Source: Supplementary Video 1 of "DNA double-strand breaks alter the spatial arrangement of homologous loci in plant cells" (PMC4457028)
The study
The authors use live imaging of Arabidopsis thaliana seedling roots to follow the position of one tagged chromosomal site on the two homologous chromosomes, in normal growth and after DNA damage.

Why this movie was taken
It belongs to the basic description of the tagged line, without DNA damage. It shows nuclei in the meristematic zone (the dividing region) of a root. The plant stably expresses lacO/LacI-EGFP (green; LacI-EGFP binds a lacO array inserted in the genome, so a spot marks the tagged locus, and can look white over magenta) and H2B-tdTomato (magenta; histone, marks chromatin). Single panel, both colours overlaid, 20 frames. The methods describe spinning-disk confocal stacks with 0.5 µm z-steps, seedlings 5 days after germination, 10 min intervals for 60 min; this does not fit 20 frames, so the interval here is unknown. No clock or scale bar is visible in the frames supplied.

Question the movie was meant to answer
How do the tagged homologous loci and the chromatin behave in a meristematic nucleus over the cell cycle?

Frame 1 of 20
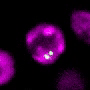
The central nucleus belongs to a root meristem cell in interphase: H2B-tdTomato fills a smooth, round body with no condensed chromosomes. Chromatin surrounds a large histone-poor interior that is almost certainly the nucleolus, where ribosomal RNA is made, and its size fits a growing, proliferating cell. The brightest H2B patches, mostly at the nuclear rim and one reaching the nucleolus, are probably chromocenters, the compact heterochromatin around centromeres and rDNA repeats.

Arabidopsis is diploid, with five chromosome pairs, so a homozygous lacO insertion gives one LacI-EGFP focus per homologue. Two bright foci lie in the chromatin between nucleolus and nuclear edge, only about one-seventh of a nuclear diameter apart; they are most simply the two homologous loci. However, a third, much fainter and blurred LacI-EGFP patch sits on the brightest H2B patch at the opposite rim. Other patches almost as rich in histone lack it, so it is probably not spillover from H2B. It may be LacI-EGFP held weakly on heterochromatin, or a locus out of focus; in the second case the close pair could be separated sister copies of one homologue. Closeness in one frame does not show pairing: in other Arabidopsis root nuclei, tagged alleles lie at widely varying distances, consistent with a largely random arrangement (PMC2820019).

Meristem cells cycle through G1, S, G2 and mitosis. Replicated sister loci in Arabidopsis may stay together or come apart (PMC4230181), so two spots do not separate G1 from G2. The experiment asks whether these loci wander, approach or separate as chromatin reorganises, giving a baseline without DNA damage.

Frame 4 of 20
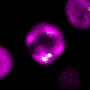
The central nucleus stays in interphase: H2B-tdTomato still outlines the histone-poor nucleolus and the same few probable chromocenters, with no sign of chromosome condensation. The two bright LacI-EGFP foci draw slightly together and then return to their spacing of about one-seventh of a nuclear diameter, with nearly the same orientation. Both end slightly closer to the nuclear edge while the chromocenters hardly move, so they jiggle locally rather than travel, as expected for loci held by their chromosome territories and surrounding chromatin. A small tilt or changed optical section could add to the shift, and nothing here shows active pairing.

One focus now looks larger and ragged. Replicated sister loci coming apart could do this, but all signals in this nucleus also brighten together in this frame, so a section passing closer to the loci, motion of the array during the scan, or noise could too; S phase cannot be inferred. The faint LacI-EGFP patch at the opposite rim disappears and returns with this brightening, which suggests that it lies at the edge of the focal depth.

Neighbouring nuclei slide relative to this one, probably through root growth or drift, and a tagged locus becomes visible in one of them.

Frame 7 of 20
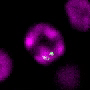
The nucleus remains in interphase, and its two tagged loci stay confined to the same patch of chromatin beside the nucleolus. Their spacing grows from about one seventh to nearly one fifth of a nuclear diameter, mostly in a single step that then holds. That is about the scale of local chromatin jiggling, and a tilt of the pair into the optical plane would look the same, so it is not evidence of active separation.

The ragged locus is compact, then ragged, then resolves into a larger and a smaller part. This back-and-forth argues against a lasting, progressive splitting of sister copies, though a flexible lacO array, or sisters briefly moving apart, could produce it.

The probable chromocenters shift slightly in different directions rather than turning together, so rigid in-plane rotation alone does not explain this interval; independent local motion or a changed section fits better. H2B-tdTomato is dimmer overall, but without condensation, and neighbouring nuclei vary too, so this does not show histone loss.

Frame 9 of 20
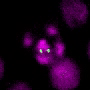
The nucleus is probably entering mitosis: its chromatin is gathering into separate condensed masses, as in prophase. H2B-tdTomato first thins between the rim patches, then in one quick step the continuous shell breaks into three peripheral blocks and a larger central mass. Condensin-driven compaction would produce this. The optical section also changed, since neighbouring nuclei shift in size and brightness, but a cut through the nuclear cap should shrink the outline, whereas these blocks still span nearly the original width. Each block may hold several of the ten chromosomes, and no metaphase plate has formed.

Both LacI-EGFP foci become compact and bright, flanking the waist of the central mass. They turn relative to each other yet stay about one fifth of a nuclear diameter apart, so the loci seem to be carried with their condensing chromosomes, without pairing.

If this is prophase, the earlier frames were probably G2 with replicated loci, making transient sister separation a more plausible cause of the ragged focus.

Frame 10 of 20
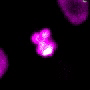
The cell has probably moved into prometaphase, or a tilted early metaphase: its chromosomes have drawn together into one dense, lobed mass about two-thirds as wide as the scattered blocks before. H2B-tdTomato brightens sharply here far more than in neighbouring nuclei, as expected when the same histone is packed into less volume. The neighbours' changed profiles show that the section also shifted, but that alone would not unite the blocks. This strengthens the prophase reading. In prometaphase, the envelope breaks down and spindle microtubules gather the chromosomes; neither is labelled here, and no straight plate is visible.

The two LacI-EGFP foci are no longer resolvable, and the LacI-EGFP signal rises more than fourfold although each locus had just looked small and compact. Chromosomes packed into one depth, a section passing closer to the loci, or both could cause this. One saturated, elongated patch at one end of the mass is long enough to contain both foci at nearly their former spacing, so crowding and saturation explain it more simply than homologue pairing. Paler LacI-EGFP marks the rest of the mass unevenly and gathers into a distinct patch in one lobe at the opposite end, while another lobe just as saturated with histone has much less. Spillover from H2B is therefore a poor explanation; LacI-EGFP bound to other chromatin, or another tagged copy partly out of focus, fits better. Which patches are the two homologous loci is uncertain.

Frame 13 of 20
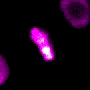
The cell has reached metaphase: its chromosomes are aligned in a single plate, seen nearly edge-on. The lobed H2B-tdTomato mass becomes a straight, narrow bar in one step, then turns by less than about 10 degrees without splitting, while neighbouring nuclei stay in interphase. In other plant cells, microtubules pull sister kinetochores toward opposite sides of the spindle, and the spindle checkpoint delays anaphase until all are attached. The unlabelled spindle therefore probably runs across this bar. A dim shoulder that briefly widens the plate could be a tilt or chromosomes at another depth.

Two main LacI-EGFP patches now lie along the plate, about two-fifths and then one-third of a plate length apart; at first a third, paler one sits near the tip beyond them. In another Arabidopsis tagged line, a metaphase plate likewise carried two clustered pairs of foci, as expected for two homologues with replicated sister copies (PMC2820019). By that reading the two patches are the two homologous loci, attached independently and not paired. The identity is not secure, though. The stronger patch continues the saturated patch seen before alignment and remains several times larger than one interphase focus, so it could still hold both earlier foci, leaving the weaker patch as another tagged copy or LacI-EGFP on other chromatin. By the end the stronger patch has a paler extension toward its tip of the plate, while the weaker one has faded, probably by leaving the focal plane, although rearrangement cannot be excluded.

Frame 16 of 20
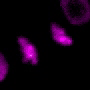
The cell has gone through anaphase: sister chromatids have come apart and two chromosome sets are moving toward opposite poles. The metaphase plate holds at first, then H2B-tdTomato splits abruptly into two ragged bands, parted at their ends but still joined or overlapping midway. One frame later the sets lie about one former plate length apart. They separated almost at right angles to the plate, supporting the inferred spindle axis. In other eukaryotes, once all kinetochores are attached, APC/C activation lets separase cut cohesin, and microtubules pull the sisters apart; the long hold and quick split fit that switch. The clear gap shows no chromatin bridge in this section.

The tagged loci cannot be followed through the split. Two LacI-EGFP patches still lie along the last intact plate, already much dimmer; no distinct focus remains as the sets part, and one frame later only one small, weak focus is visible, in one set. The neighbouring nuclei also lose much of their signal during the split, so the loci have probably left the focal plane rather than lost LacI-EGFP. Each set should inherit one copy of both tagged homologues, and in another Arabidopsis tagged line anaphase cells do show two pairs of foci (PMC2820019); unequal inheritance cannot be inferred here.

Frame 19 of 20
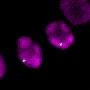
The two daughter nuclei are re-forming: the chromosome sets have stopped moving apart and are decondensing through telophase into early G1. Each ragged set first compacts into a smooth, bright H2B-tdTomato mass, then widens and dims; after a last slight separation the daughters' centres come about a tenth closer again. The daughter whose H2B fades first becomes nearly round, with chromatin around a histone-poor interior, probably a nucleolus reassembling at rDNA; its sister lags, with a fainter hollow. In other eukaryotes, Cdk1 inactivation and phosphatase activity drive loss of condensation and envelope rebuilding. A phragmoplast is probably building the new wall in the dark gap, but is unlabelled.

Each daughter now shows one clear LacI-EGFP focus, supporting the earlier view that the missing signal was dim or out of focus. At first the two foci hold similar places, toward the same end of the former plate, as expected for sister copies of one homologue, though their identity is unproven. They then part: the lagging daughter's focus ends at its pole-facing edge, and the other on the side nearer the division plane. Loosening chromatin or nuclear rotation could do this. Before that, the lagging daughter briefly carries a second, paler, ragged patch beside its focus. This could be the other homologue passing through focus or a stretched array, and it is gone by the end; one remaining focus does not show pairing.

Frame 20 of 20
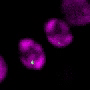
Both daughter nuclei continue into what is probably early G1, decondensing in parallel: the histone-poor interior deepens in each, as expected if nucleoli are re-forming. The lagging daughter's hollow is clearer than before but still shallower than its sister's, so it has advanced without closing the gap. H2B-tdTomato brightens at opposite ends of this nucleus and in one patch of its sister, but their outlines do not shrink, so this is more likely uneven decondensation, nascent chromocenters or a changed section than recondensation. The daughters' spacing barely changes.

The LacI-EGFP focus in the lagging daughter leaves its pole-facing edge, moving by about a quarter of a nuclear width after allowing for nuclear drift and roughly doubling its depth from the edge. Loosening chromatin could permit such a move, but nuclear rotation, or the other homologue coming into focus, would look the same. Its sister's focus keeps its place near the edge and dims, probably by leaving focus rather than through locus loss.

The two foci still lie toward the same end of the former plate, and their places are slightly more alike than one frame earlier, so the difference that arose during telophase is not growing here. With one focus per daughter, the movie ends without showing how the homologues are arranged in G1.

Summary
A root meristem cell compacts its chromosomes and gives one set to each daughter; the tagged loci appear to travel with their chromosomes, though they are lost from view during the split itself. The frame interval is unknown, so times are frame numbers. From frames 1 to 7 the nucleus is in interphase, probably G2, with chromatin around a large probable nucleolus. Two LacI-EGFP foci, most simply the two homologous loci, stay in one patch of chromatin, one-seventh to one-fifth of a nuclear diameter apart; a much fainter third patch shows at the opposite rim in frames 1, 2 and 4. Chromatin condenses by frame 9, probably through condensin, and gathers into one mass at frame 10. The chromosomes form a metaphase plate from frame 11, presumably held by the unlabelled spindle until all kinetochores attach. The plate splits abruptly at frame 15, when no LacI-EGFP focus is visible, and two separate sets are clear at frame 16, as expected when cohesin is cut. By frames 19 and 20 both sets decondense around histone-poor interiors, probably new nucleoli, and each shows one LacI-EGFP focus in probable early G1.

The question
The movie answers this partly. Chromatin behaviour is clear: interphase (1–7), condensation (9–10), alignment (11–14), separation (15–16) and re-formed nuclei (19–20). Before mitosis the two bright foci move only locally and remain separate. They merge into one saturated patch at frame 10, more simply by crowding than by pairing. Two patches along the plate at frames 11–14 fit two unpaired homologues, as reported in another tagged line (PMC2820019), but the stronger patch is large enough to hold both earlier foci, so identity is not secure. Both daughters carry the tag, consistent with sister copies being shared out. Homologue behaviour after metaphase is unresolved: the foci drop out at the split and each daughter ends with one clear focus. S phase is not identifiable, G1 is barely sampled, and this is one division.

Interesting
First, the brightest loci keep to one side: the same end of the nucleus before mitosis, of the chromosome mass at frame 10, and of both daughters at frames 17–20. Along the spindle axis the daughters' foci do part during telophase. Chromosome neighbourhoods may be partly inherited. Confidence is low, as weaker LacI-EGFP also appears at the opposite side. Tracking many divisions in 3D against randomised positions would test it.

Second, LacI-EGFP does not always form just two spots. One focus turns ragged and briefly divides (frames 4–7), and a faint patch lies at the opposite rim, seen again as extra signal in the opposite lobe at frame 10. The close pair could be separated sister copies, with the other homologue out of focus, or the array may stretch and LacI-EGFP may bind other chromatin weakly. In fixed Arabidopsis G2-content nuclei, sister loci are often apart (PMC4230181). Confidence is low to moderate; fast 3D imaging with a replication marker such as PCNA, an unlabelled-array control and cohesin mutants could distinguish these.

Third, one daughter rounds and opens a histone-poor interior before its sister, which is still shallower at frame 20 although both deepen at a similar pace. This could reflect asymmetric mitotic exit, perhaps linked to cell position. Confidence is low, since tilt or focus could mimic it; nucleolar and envelope markers in full stacks would test it.

